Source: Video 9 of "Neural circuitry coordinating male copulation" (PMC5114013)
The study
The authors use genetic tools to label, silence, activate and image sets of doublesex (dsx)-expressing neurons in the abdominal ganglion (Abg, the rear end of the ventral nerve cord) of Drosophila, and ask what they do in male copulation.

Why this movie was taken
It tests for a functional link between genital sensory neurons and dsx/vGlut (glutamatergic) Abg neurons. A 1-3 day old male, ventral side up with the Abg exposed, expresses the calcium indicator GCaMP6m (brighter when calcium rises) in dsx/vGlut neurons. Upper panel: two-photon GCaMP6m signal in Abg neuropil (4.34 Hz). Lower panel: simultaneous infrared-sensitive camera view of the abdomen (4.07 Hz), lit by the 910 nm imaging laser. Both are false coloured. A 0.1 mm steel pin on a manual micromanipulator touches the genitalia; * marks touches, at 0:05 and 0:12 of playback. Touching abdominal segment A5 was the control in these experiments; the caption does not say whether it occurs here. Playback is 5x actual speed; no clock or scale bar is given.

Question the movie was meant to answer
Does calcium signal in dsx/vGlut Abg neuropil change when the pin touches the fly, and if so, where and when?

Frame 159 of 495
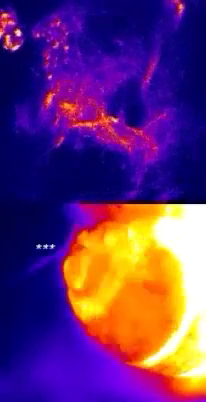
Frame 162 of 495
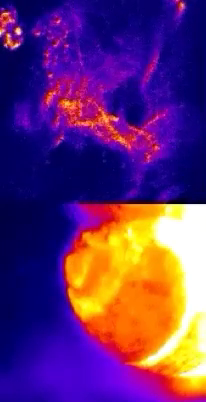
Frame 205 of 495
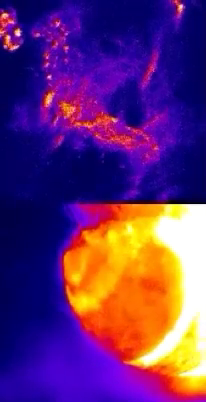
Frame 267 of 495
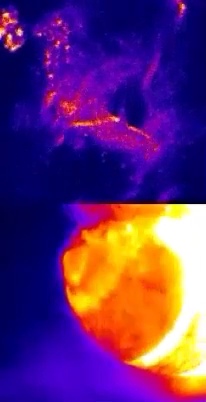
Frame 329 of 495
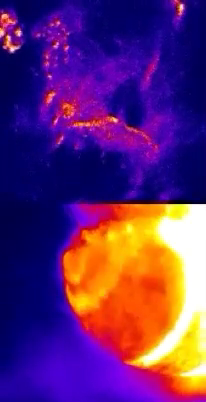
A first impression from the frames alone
The spontaneously pulsing strand seems to drop out after both touches and returns several seconds after the pin leaves. Seen: before touch the strand is one of the crispest structures and pulses repeatedly. It is hard to find as the touch response grows (frames 162-198) and is distinct again by about frames 205-212. After the second touch it is lost from about frame 355 through frame 452, including late in the hold and after release, when the surrounding mesh has largely faded, and it reappears at frames 466-473. Masking by bright mesh is therefore a weak explanation for the late part. Inference: touch may silence a tonically or rhythmically active dsx/vGlut neurite while exciting its neighbours, so the population would contain opposite-sign responses. Established: the study describes dsx GABA neurons that inhibit dsx/vGlut neurons, a possible source. The main rival is a depth shift of the ganglion while the pin presses. That rival fits the hold well, but it fits the several seconds of absence after release less well.

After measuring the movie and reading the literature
Genital touch may silence one copulation-circuit fibre
In one male fly, touching the genitals brightened most of the labelled copulation neurons, but one fibre that had been bright all along dimmed (clearly after the long touch, weakly after the brief one) and then recovered, as if that neuron were being shut off.

The tests that would settle this, a calcium-insensitive depth channel, more touches and dsx/Gad1 silencing, cannot be run on this movie. The case rests on one strand in one fly and two touches.

When a pin touches the genitalia, much of the dsx/vGlut neuropil brightens, as the movie was made to show. One structure does the opposite. A thin strand crossing below the compact focus is bright and fluctuating before touch. During the 12 s touch it declines with a time constant near 4 s, stays at minimum about 6 s after the pin leaves, then climbs back within about 2 s. Its raw signal reaches 180 display units, against at least 242 in every earlier window, while flanking tissue is at baseline. The fall at touch onset exceeds that at all 168 untouched start frames, which overlap. Masking is therefore excluded for this touch.

The 1 s touch is weaker evidence. The whole-strand raw signal does not fall. The tip beside the dark gap, free of mesh, falls just beyond the untouched range (-36 against -35), and the faint smudge passes one test but fails another. So the fall is clear after one of two touches and marginal after the other.

The serious rival is a local depth shift. For it: the abdomen moves during the hold, two landmarks are unusually bright, and puncta and the dark-gap edge nearest the strand sit at the low edge of their normal pattern match, even after release. Against it: the isolated bead, beads and small blob keep their patterns (0.94-0.98) while the strand drops to 0.68; the abdomen settles by about frame 443, well before recovery; matched untouched frames predict 275 against 187 observed; and the kinetics resemble calcium decay. I favour a real calcium fall but cannot exclude a shift.

The mechanism is untested. dsx/Gad1 neurons respond to genital touch and lie near dsx/vGlut dendrites, so they are a plausible source; loss of excitation would look the same.

The paper reports no decrease. Fig 7d, apparently this field mirrored, leaves the strand grey because its map excludes decreases. The Discussion considers touch-evoked inhibition but notes that silent neurons would give no signal, and Fig 8b draws reciprocal inhibition. This strand was not silent, so it bears on that question. Opposite-sign sensory reflexes are known in insect legs; an instance in the genital circuit would be new. Video 10, of different neurons, shows no counterpart.

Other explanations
1) Local depth shift or deformation (~0.25). For: abdomen displaced during the hold; small blob and top-right spot brighter than in most untouched windows in 385-456; bead sharpness 9.8 against 10.7 (sd 0.4) in the hold; whole-landmark match a little worse than typical (17.7 against 15.5, 95th percentile 17.9); near-strand puncta and dark gap at the low edge of their range after release. Against: the abdomen image returns to near its resting level by ~frame 443 (difference 8; brief 15-19 excursion near 451-455) while the strand stays at minimum to ~457; most landmarks keep their pattern while the strand does not; landmark-matched untouched frames give 275 against 187 observed; the fall is a seconds-long exponential.

2) Masking by bright mesh: rejected for the long touch (flanks at baseline, raw fall). For the brief touch it explains most of the visual loss.

3) Spontaneous pause coinciding with touch (~0.1). For: only two touches, one strong; contrast drifting down from ~frame 326. Against: no comparable fall among 168 overlapping untouched start frames, which are far fewer independent samples.

4) Bleaching or display rescaling: rejected; the strand returns to 295 and cells are flat.

5) Real fall by lost excitation, after-hyperpolarisation or changed proprioceptive drive rather than dsx/Gad1 inhibition: open.

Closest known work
Nearest: PMC5114013 (source, opened). Same movie and neurons; reports touch-evoked increases, Gad1-vGlut apposition, a model of reciprocal inhibition and touch-evoked inhibition as an untested possibility. Left as new: a visible fall in one bright dsx/vGlut neurite.

PMC5110242 (Insight, opened): draws one motor neuron active while an inhibitory interneuron silences the retractor's; no recording.

PMC13009157 (opened, passages): fly leg hair plates wired to excite one movement and inhibit the opposite; cites cockroach work where a hair plate excites extensor and indirectly inhibits flexor motor neurons. This is the known kind; it concerns legs, not genitalia.

PMC9007984 (opened, passages): genital bristle neurons and copulation duration; speculates bristles could activate dsx-GABA neurons that inhibit dsx/vGlut.

PMC12788803 (opened, passages): neurons of the internal male reproductive organs; no touch-evoked inhibition in the passages read.

PMC6197219 (abstract only): nerve cord imaging method.

Nine searches surfaced no report of genital touch lowering calcium in dsx/vGlut neurons.

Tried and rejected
Inverting an assumed ImageJ Fire table: large residuals in noisy pixels, so red+green used. Regression of strand on landmark appearance: no cross-validated power (r -0.05), discarded. Strand, rod and blob as one rhythmic unit: rejected, r 0.24-0.30. Touch effect on rod/blob: after the long touch the onset test is not unusual, and the brief touch's fall starts from a preceding transient, so not claimed. Smudge as independent support for the brief touch: fails the onset test. Decreases in Video 10: only diffuse dimming, consistent with bleaching, and scattered puncta.

